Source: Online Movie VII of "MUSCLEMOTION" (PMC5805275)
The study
The authors present open-source ImageJ software that measures movement in high-speed videos of heart cells and tissues from pixel-intensity changes between frames, and test it on many preparations and imaging methods.

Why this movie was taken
It is the example for traction force microscopy. Single cardiomyocytes derived from human pluripotent stem cells (18 to 30 days after the start of differentiation) are grown on a soft polyacrylamide gel patterned with gelatin and containing fluorescent beads. The bright dots are beads in the gel, not a label in the cell; bead displacement is used as a measure of contractile force. Single greyscale panel, 382 frames, with no printed clock or scale bar. Frame interval, pixel size, cell line and any treatment or pacing of this particular recording are not given in the text available.

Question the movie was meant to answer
Do the beads in the gel move over time, where in the field, and with what time course?

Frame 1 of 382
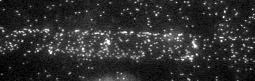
A single human stem-cell-derived cardiomyocyte grips a soft polyacrylamide gel through adhesions to patterned gelatin, and the gel acts as its spring load. In cardiomyocytes generally, an action potential admits calcium, which triggers further release from the sarcoplasmic reticulum; calcium binding to troponin lets myosin pull on actin, and the sarcomeres shorten. Myofibrils pass that tension through integrin adhesions into the gel, which recoils when calcium is cleared. Because the gel is elastic, bead displacement reports the pull, and its time course should follow the twitch. In an elongated cell with aligned myofibrils, the largest displacements are expected near the two ends, directed inward.

The cell itself is unlabelled, so its outline must be inferred. A long band with straight edges holds beads far more densely than the gel beside it, and probably marks the gelatin strip on which the cell lies, with bright clusters at the blunt end shown in the close-up. Those clusters may be beads gathered at the pattern or cell edge; they do not by themselves show force. One frame offers no unstrained reference, so whether the cell is resting or contracting is still open. Inward bead movement followed by recoil would reveal a beat.

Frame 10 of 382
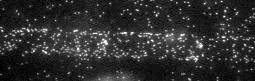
The cardiomyocyte is relaxing. Beads near its blunt end move outward, away from the cell's middle, while those toward the opposite end move outward the other way by a similar amount. Edge beads at mid-length hardly shift along the cell, but there the gel on both sides, having bulged away from the cell, settles back toward it. Gel farther to the sides moves much less than the ends, so this is not stage drift. The pattern is the reverse of a contractile pull and fits elastic recoil of the gel as sarcomere tension falls, so frame 1 probably caught the cell at or very near peak contraction.

The end cluster hardly moves over the first three frames, then travels outward steadily and is still moving at frame 10, so relaxation is probably incomplete. Its beads also spread apart, perhaps as locally compressed gel re-expands, though a focus change could contribute. Underneath, calcium is probably being returned to the sarcoplasmic reticulum by SERCA and expelled by sodium–calcium exchange, letting cross-bridges detach. A plateau would give the resting reference.

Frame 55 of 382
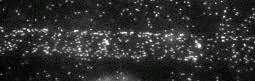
The cardiomyocyte finishes relaxing, rests, then begins another contraction. The end cluster creeps slightly farther outward until about frame 17 to 25, then holds nearly still through frame 47, which supplies the missing resting reference. This is rest between beats; it does not show zero tension, since the cell may keep some resting pull on the gel.

Between frames 47 and 55 the cell pulls again: the cluster jumps inward, beads at the opposite end shift toward it, and mid-length beads move little. Beads just beyond the blunt end follow by a smaller amount, as expected when an elastic gel spreads a load applied at adhesions. The cluster also compacts, supporting local gel compression, though motion blur could add to this.

A new action potential has probably released calcium and re-engaged cross-bridges. Whether frame 55 is the peak or still the upstroke is unclear, and nothing here shows whether the beat is spontaneous or paced.

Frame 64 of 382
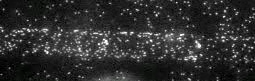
The cardiomyocyte completes its contraction and is now partway through relaxing, so frames 55 and 64 look nearly alike although they lie on opposite sides of a beat. The blunt-end cluster keeps moving inward to a maximum near frames 58–59, showing that frame 55 was still the upstroke. It then backs off only slightly by frame 61 before moving outward faster, returning by frame 64 to about its frame 55 position, still short of the resting reference.

Beads toward the opposite end mirror this inward-then-outward path. At the blunt end, displacement falls off toward mid-length, and nearby gel beside the strip follows by less than half as much, consistent with adhesions concentrating the load at the ends. The cluster narrows at peak and broadens again, supporting reversible gel compression.

Inward pull outpaces recoil. Calcium release probably recruits cross-bridges quickly, whereas calcium removal and cross-bridge detachment probably set the slower, initially hesitant relaxation.

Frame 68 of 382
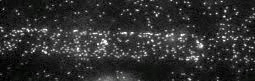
The cardiomyocyte keeps relaxing, and the gel pulls its ends back out as sarcomere tension falls. The blunt-end clusters move outward throughout, with larger steps through frame 66 and generally smaller ones after. Beads toward the opposite end move the other way, while some along the mid-strip edge barely shift, so this remains a two-ended release and not stage drift. Recoil is therefore past its fastest phase but still incomplete at frame 68.

Gel just beyond the blunt end travels outward almost as far as the clusters over this interval, whereas beads beside the end shift only about a third as much. This fits a load applied mainly along the cell's long axis, probably by aligned myofibrils. The clusters also loosen slightly, consistent with compressed gel re-expanding.

Underneath, falling calcium probably leaves fewer cross-bridges attached. The slowing is expected as the gel nears its resting shape and its restoring force shrinks, while remaining cross-bridges and cell viscosity may draw out the tail.

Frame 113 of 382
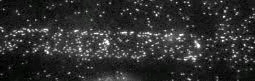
The cardiomyocyte finishes relaxing, rests, and then starts another beat. The blunt-end cluster creeps slightly outward until about frame 75 to 83 and holds nearly still through frame 110, so the gel settles back to a stable diastolic shape. By frame 113 the cell is pulling again: the cluster moves inward and compacts, while beads in the other half of the strip shift toward it by a similar amount. Edge beads at mid-length shift only about a tenth as far along the cell, but there the gel on both sides is pushed outward, away from the cell's axis. This is expected when gel under the cell is squeezed lengthwise and expands sideways.

The pull starts at about frame 111 and the previous one just after frame 53, so beats start about 57 frames apart. Frame 1, at or near a peak, and the peak at 58–59 fit that spacing, suggesting a steady rhythm. Spontaneous pacemaking, common in these immature cells, or electrical pacing could produce it.

During the pause, cytosolic calcium is probably low and the sarcoplasmic reticulum refilled; a new action potential then re-engages cross-bridges. Whether frame 113 is the peak remains open.

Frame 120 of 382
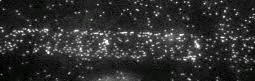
The cardiomyocyte completes its third visible contraction and is already relaxing, so frame 113 was still the upstroke. The blunt-end cluster moves inward through frame 115, turns at about frame 116, and recoils to nearly its frame 113 position by frame 120. Beads toward the opposite end shift inward and then back. Mid-strip edge beads stay almost fixed along the cell, but the gel there swells sideways to its greatest extent at the peak and then draws back in, while gel around both ends is drawn toward the cell's axis and released. This reversible four-way pattern fits a two-ended lengthwise pull. Gel just beside the blunt end follows by roughly a quarter to two-fifths as much, again placing the load near the cell ends.

The previous peak was at about frame 59 and frame 1 lay near another, so beats recur about every 57 frames. This strengthens the case for a steady rhythm without separating pacing from automaticity.

The fastest inward step of this beat is again nearly twice the fastest recoil step, so the cell loads faster than it releases, although near the peak the late pull has already slowed to about the recoil speed. At the turning point, cross-bridge detachment is probably starting to outweigh attachment as calcium falls, letting the stretched gel pull back.

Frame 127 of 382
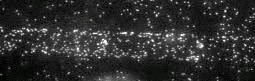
The cardiomyocyte keeps relaxing from its third visible contraction, and the gel draws its two halves apart again. The blunt-end cluster travels outward throughout, with larger steps through about frame 122 and only small ones by 126–127, so recoil is now entering its slow tail. Beads in the other half move the opposite way. These include an interior group near mid-length, while edge beads slightly nearer the blunt end barely shift; the mechanical balance point therefore probably lies between them.

Gel just ahead of the blunt end recoils nearly as far as the cluster, whereas gel beside it moves about a third as much, repeating the lengthwise loading of the previous beat. The cluster also opens from a narrow streak into a rounder group, consistent with compressed gel re-expanding.

This matches the same stage after the earlier peak, so relaxation looks reproducible. Falling calcium and cross-bridge detachment probably release the load, with residual cross-bridges and cell viscosity possibly prolonging its end.

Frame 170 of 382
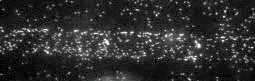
The cardiomyocyte completes its relaxation, rests through a full diastole, then begins a fourth visible contraction. The blunt-end cluster creeps slightly outward to about frame 134 and then holds nearly still through about frame 168, so the gel has settled and no intermediate beat appears. By frame 170 the cluster has moved inward and closed from a loose ring into a compact knot, while beads in the other half shift toward it and some mid-strip edge beads barely move along the cell. Interior beads partway in from the blunt end follow by about two-thirds as much, and those along one long edge by about two-fifths, so the pull is strongest near the cell's end but is already spread over much of its length.

This upstroke falls on schedule: the last three onsets lie about 57 frames apart. Such regularity still fits either pacing or automaticity. A new action potential has probably released calcium and re-engaged cross-bridges; from the earlier rhythm, the peak would be expected near frame 174, so frame 170 is probably still upstroke.

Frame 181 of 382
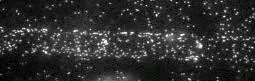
The cardiomyocyte completes its fourth visible contraction and is well into relaxing. Frame 170 was upstroke, as suspected. The blunt-end cluster keeps moving inward, peaks near frame 174, backs off slightly by 175, then recoils fastest until about 179 and more slowly to 181. Beads near mid-length and toward the opposite end shift toward the cluster and then away, so both halves load and release together. Gel just beside the blunt end moves between a fifth and a half as far, depending on the side. The cluster narrows at peak and becomes rounder again, supporting reversible compression.

With peaks near 59, 116 and now 174, the period stays close to 57.4 frames, strengthening the regular rhythm without identifying its source. The steps inward between 170 and 172 exceed any recoil step, so this beat too loads faster than it releases. Calcium removal and cross-bridge detachment probably pace the release, with gel recoil re-extending the cell.

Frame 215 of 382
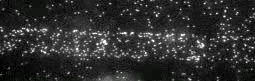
The cardiomyocyte finishes relaxing from its fourth visible contraction and then rests. The blunt-end cluster travels outward until about frame 192, with most of the movement before frame 187, then holds its place through frame 215 within frame-to-frame flicker. Beads near mid-length and toward the opposite end shift the other way over the same period, completing the two-ended release. The cluster reopens into a loose ring as locally compressed gel re-expands, the resting form it had before this beat.

Settling about 18 frames after the peak near frame 174 matches the earlier beats, so the relaxation tail is reproducible. No intermediate twitch appears in the sampled frames, and the next upstroke would be expected near frames 221–228.

During this pause cytosolic calcium is probably low, with the sarcoplasmic reticulum reloaded and few cross-bridges cycling. The steady bead positions show unchanging load, but cannot exclude constant resting tension.

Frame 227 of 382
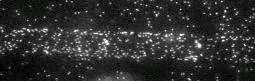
The cardiomyocyte ends its diastole abruptly and starts a fifth visible contraction. The blunt-end cluster holds its open resting form through frame 225, then by frame 227 has shifted inward and closed into a compact knot. Beads near mid-length and in the far half move toward it in the same step, while beads along the mid-strip edge between the two halves stay nearly fixed along the cell. The nearest gel ahead of the blunt end is drawn inward too, whereas gel well to the sides moves little, so the load is again lengthwise.

Onset falls in the predicted window, keeping the period at about 57 frames, which still cannot separate pacing from automaticity. There is no gradual creep beforehand, and both ends and the beads between them begin to move within the same frame. An action potential probably triggers near-synchronous calcium release along the cell. The beads cannot prove this, because tension in a cell held at both ends loads both adhesions at once even if only part of it is active. Frame 227 is probably early upstroke, with the peak expected near frame 231.

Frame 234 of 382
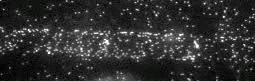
The cardiomyocyte completes its fifth visible contraction and starts to relax, confirming that frame 227 was upstroke. The blunt-end cluster is already moving inward at close to its fastest rate, slows after frame 229, peaks near frame 231, then recoils to between its frame 228 and 229 positions by frame 234. Beads in the far half move toward it and then begin to return, while gel just beside the blunt end shifts about a quarter to a half as much, depending on the side.

The peak arrives when predicted. Four peaks now lie 57.4 frames apart, agreeing within about a fifth of a frame. Spontaneously beating clusters of human stem-cell-derived cardiomyocytes vary by about 2–3% from beat to beat (PMC6773847), roughly ten times more, so the rhythm leans toward electrical pacing, though the intervals are few.

The largest pull step is about twice any recoil step so far in this beat, supporting a faster pull than early release. The slowing before peak fits auxotonic shortening: the stretched gel resists more as it deforms, and muscle generally shortens more slowly against higher load. Calcium has probably also begun to fall, so detachment soon outweighs attachment and the gel pulls back.

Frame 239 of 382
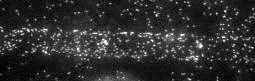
The cardiomyocyte passes through its fastest release and is now easing toward rest after its fifth visible contraction. The blunt-end cluster moves outward throughout, with its largest steps through frame 236 and about half-size steps by 238–239, so recoil is slowing but incomplete. Beads near mid-length and in the far half travel the opposite way, so both halves unload together.

The nearest gel ahead of the blunt end recoils most of the way with the cluster, interior beads partway in from that end move a bit over half as far, and gel beside it a quarter to a half, depending on the side. This again fits adhesions near the end passing on a mainly lengthwise pull. The cluster opens from a streak into a rounder group as its members separate, consistent with compressed gel re-expanding.

The timing matches earlier beats, so relaxation remains reproducible. Calcium removal is probably letting cross-bridges detach, while the gel's restoring pull weakens as its deformation shrinks; slowing recoil alone cannot separate these contributions.

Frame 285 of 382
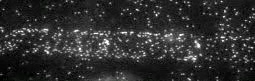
The cardiomyocyte completes relaxation, rests through another diastole, then starts its sixth visible contraction. The blunt-end cluster moves slightly outward until about frame 247–254, reopens into its loose ring, and holds still until about frame 283. Since a full twitch lasts over 20 frames, an extra beat or a sizeable aftercontraction would have shown; none appears, so calcium probably stayed low and its release remained stable.

By frame 285 the cell has pulled again: the cluster moves inward and compacts, while beads near mid-length and in the far half shift toward it. Interior beads partway in from the blunt end follow by about two-thirds as much, and gel just beside that end by less than half, so the cell is shortening over much of its length while the load on the gel stays greatest near the ends.

A new action potential has probably re-engaged cross-bridges on schedule. The steady period still leans toward pacing without proving it. With the next peak expected near frame 288–289, frame 285 is probably upstroke.

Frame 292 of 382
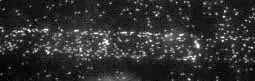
The cardiomyocyte completes its sixth visible contraction and is relaxing by frame 292, so frame 285 was upstroke. The blunt-end cluster moves inward quickly to frame 287, slows to its furthest point near frames 288–289, then turns by 290. Its recoil is hesitant at first and faster by 291–292, probably because some cross-bridges still hold load until calcium falls further. Beads in the far half move toward the cluster and back on nearly the same schedule, while the nearest gel ahead of the blunt end travels most of the way with the cluster and gel beside it less than half as far.

Frames 285 and 292 look alike, but the load is shared differently. At 292 both ends are displaced more than at 285, while beads between mid-length and the ends are displaced less. Polyacrylamide gels are nearly purely elastic (PMC7334032), so this probably reflects the cell more than the gel: its interior seems to pull early and let go early, while the ends hold on. The peak arrives within a frame of expectation, keeping the period near 57.4 frames.

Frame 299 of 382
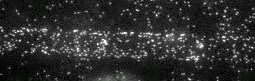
The cardiomyocyte gives up most of its remaining load, and the gel stretches it back toward resting length. The blunt-end cluster moves outward throughout, in fairly even large steps until about frame 295 and in much smaller ones by 297–299. Recoil has therefore entered its slow tail about 10 frames after the peak, as in earlier beats.

Displacement is graded along the cell. Far-half beads move outward the other way by nearly as much as the cluster, the mid-length group moves roughly half as far, and edge beads between that group and the blunt end barely shift. This suggests sarcomeres lengthen over much of the cell, although gel elasticity would also smooth the pattern. Gel straight ahead follows almost fully and gel beside the end only about a third as far, while the cluster opens as compressed gel re-expands.

Calcium removal probably leaves progressively fewer attached cross-bridges; similar timing each beat suggests this clearance is stable.

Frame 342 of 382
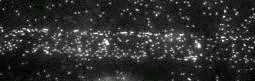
The cardiomyocyte gives up the last of its load, rests through another diastole, then starts its seventh visible contraction, counting the one under way at frame 1. The blunt-end cluster creeps slightly outward until about frame 313, then keeps its open ring form through frame 340, with no extra twitch or aftercontraction. Cytosolic calcium probably stays low here while the sarcoplasmic reticulum holds its store.

By frame 342 the cell pulls again: the cluster shifts inward and closes into a compact knot, while mid-length and far-half beads move toward it. Interior beads partway in from the blunt end follow by about two-thirds as much, and gel just beside that end by a quarter to two-fifths, so the load again falls mainly near the end and along the cell.

Onsets over five cycles now put the period at 57.4 frames with hardly any variation, which leans toward pacing over automaticity. With a peak expected near frame 346, frame 342 is probably upstroke, driven by renewed calcium release and cross-bridge attachment.

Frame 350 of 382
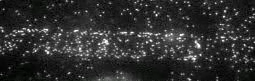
The cardiomyocyte completes its seventh visible contraction and is already unloading, which confirms that frame 342 was upstroke. The blunt-end cluster moves inward in shrinking steps from frame 342 to its furthest point near frames 345–346, eases back only slightly by 347, then recoils faster through 350. Slowing before the peak fits shortening against a load that rises as the gel deforms, while the hesitant turn probably reflects cross-bridges still holding force as calcium begins to fall.

Far-half beads move toward the cluster and return on nearly the same schedule. Gel beside the blunt end follows by less than half, so the strongest pull remains near the cell end. Interior beads partway in follow by more than half and lead the early release.

The peak arrives on time, putting the average over five cycles at 57.4 frames; so steady a rhythm leans toward pacing. Frame 350 resembles frame 342 in the opposite phase, but its ends are displaced more and its interior less, as in the previous beat, so the cell's middle again probably unloads before its ends.

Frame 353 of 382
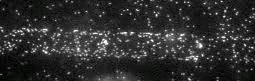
The cardiomyocyte is partway through its seventh visible relaxation, and the gel is stretching it back toward resting length. The blunt-end cluster moves outward in each frame, with a slight slowing after frame 351, so the slow tail may be starting about seven frames after the peak, close to the timing of earlier beats. Far-half beads recoil by a similar distance in the opposite direction and the mid-length group by roughly half as much, while some edge beads between that group and the blunt end stay nearly fixed. The nearest gel just ahead of the end keeps pace with the cluster, which opens from a diagonal streak into a separate bead and a rounder group as compressed gel re-expands.

Falling calcium is probably leaving fewer cross-bridges attached, letting sarcomeres lengthen under the gel's stored elastic energy. The gel pulls back less as its deformation shrinks, which by itself would slow the recoil.

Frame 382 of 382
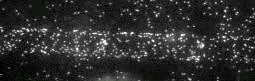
The cardiomyocyte gives up its last active load and rests, so the recording ends in diastole. The blunt-end cluster makes most of its remaining outward movement by frame 358, creeps slightly until about 363–367, then stays still through 382, reopened into the ring form of earlier rests. Beads in the far half finish shifting the opposite way, while mid-strip edge beads stay nearly fixed. Settling about 18–21 frames after the peak matches earlier beats, and with the next upstroke expected near frame 398, the quiet ending is a normal pause, not arrest.

Underneath, calcium is probably back at its diastolic level and few cross-bridges are cycling, though constant resting tension would be invisible without a cell-free reference.

Across the movie, the cell repeatedly pulls both halves inward every 57.4 frames, with a fast rise and a slower tail, and returns to the same resting bead positions each time. The near-absence of variation between beats favours pacing, but bead positions alone cannot prove it; how much force the cell makes also needs gel stiffness and scale.

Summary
A single cardiomyocyte repeatedly shortens against a soft gel, which stores its pull elastically and re-extends it. In cardiomyocytes generally, calcium release lets myosin pull on actin, and adhesions pass the force outward; none of these molecules is visible here. The movie opens with the cell at or very near peak contraction. Further contractions begin just after frames 53, 110, 168, 225, 283 and 340 and peak near 59, 116, 174, 231, 288 and 346, every 57.4 frames with intervals agreeing within about a fifth of a frame. Each time, both ends draw toward a zone near mid-length that is nearly still along the cell, while the gel beside that zone bulges sideways and then settles back. Inward movement takes about 5–6 frames, is about twice as fast at its fastest as the release, and slows before the peak. Release starts hesitantly, speeds up, then tails off until about 18–21 frames after the peak, probably as calcium is cleared and cross-bridges detach. Resting bead positions recur within about 1% of the twitch, so resting load shows no obvious drift, although constant resting tension would be hidden.

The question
Yes, the beads move, rhythmically and reversibly. Movement is largest in two places, at the blunt end and at a matching peak toward the far end of the strip, directed inward during contraction. It shrinks toward mid-length. Beyond the blunt end it fades with distance, from most of the cluster's movement to about half and then a quarter. Gel beside that end moves a quarter to a half as far. At mid-length the remaining movement is sideways, away from the cell, by about a seventh of the end displacement or less. Frame 1 (contracted) against 215 and 382 (rest) shows where; frames 113 (loading) and 292 (unloading) show intermediate states; frames 225–247 trace a whole beat. The movie answers clearly for movement, location and time course in frames. It answers only partly for contraction in physical terms: seconds, micrometres and force need the frame interval, pixel size, gel stiffness and an unloaded reference.

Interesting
The interior and the ends do not load and unload in step. At the same end displacement, beads between mid-length and the ends are displaced about two-thirds as far during the pull but only a little over half as far during release, in all six complete beats. Polyacrylamide gels are nearly purely elastic (PMC7334032), so the cell's middle may pull and let go slightly before its ends, or cell viscosity may hold the ends back. I am confident of the difference, unsure of its cause; sarcomere tracking together with bead tracking would test it.

The rhythm is extremely regular, with no extra twitch or sizeable aftercontraction. Spontaneously beating clusters of human stem-cell-derived cardiomyocytes vary by about 2–3% (PMC6773847), far more than here, so pacing is more likely than automaticity. Six intervals are few and a very stable pacemaker is not excluded; pacing records, or an unpaced recording with calcium imaging, would decide.

The pull looks uneven across the cell's width. Beads along one long edge shift roughly twice as far as those along the other between mid-length and the blunt end, and somewhat less than twice as far in the far half, where the interior moves most. Myofibrils or adhesions may be concentrated on one side, or the outer row of beads may lie at the cell's margin. I am moderately sure of the asymmetry, unsure of its cause; α-actinin and vinculin staining would test it.

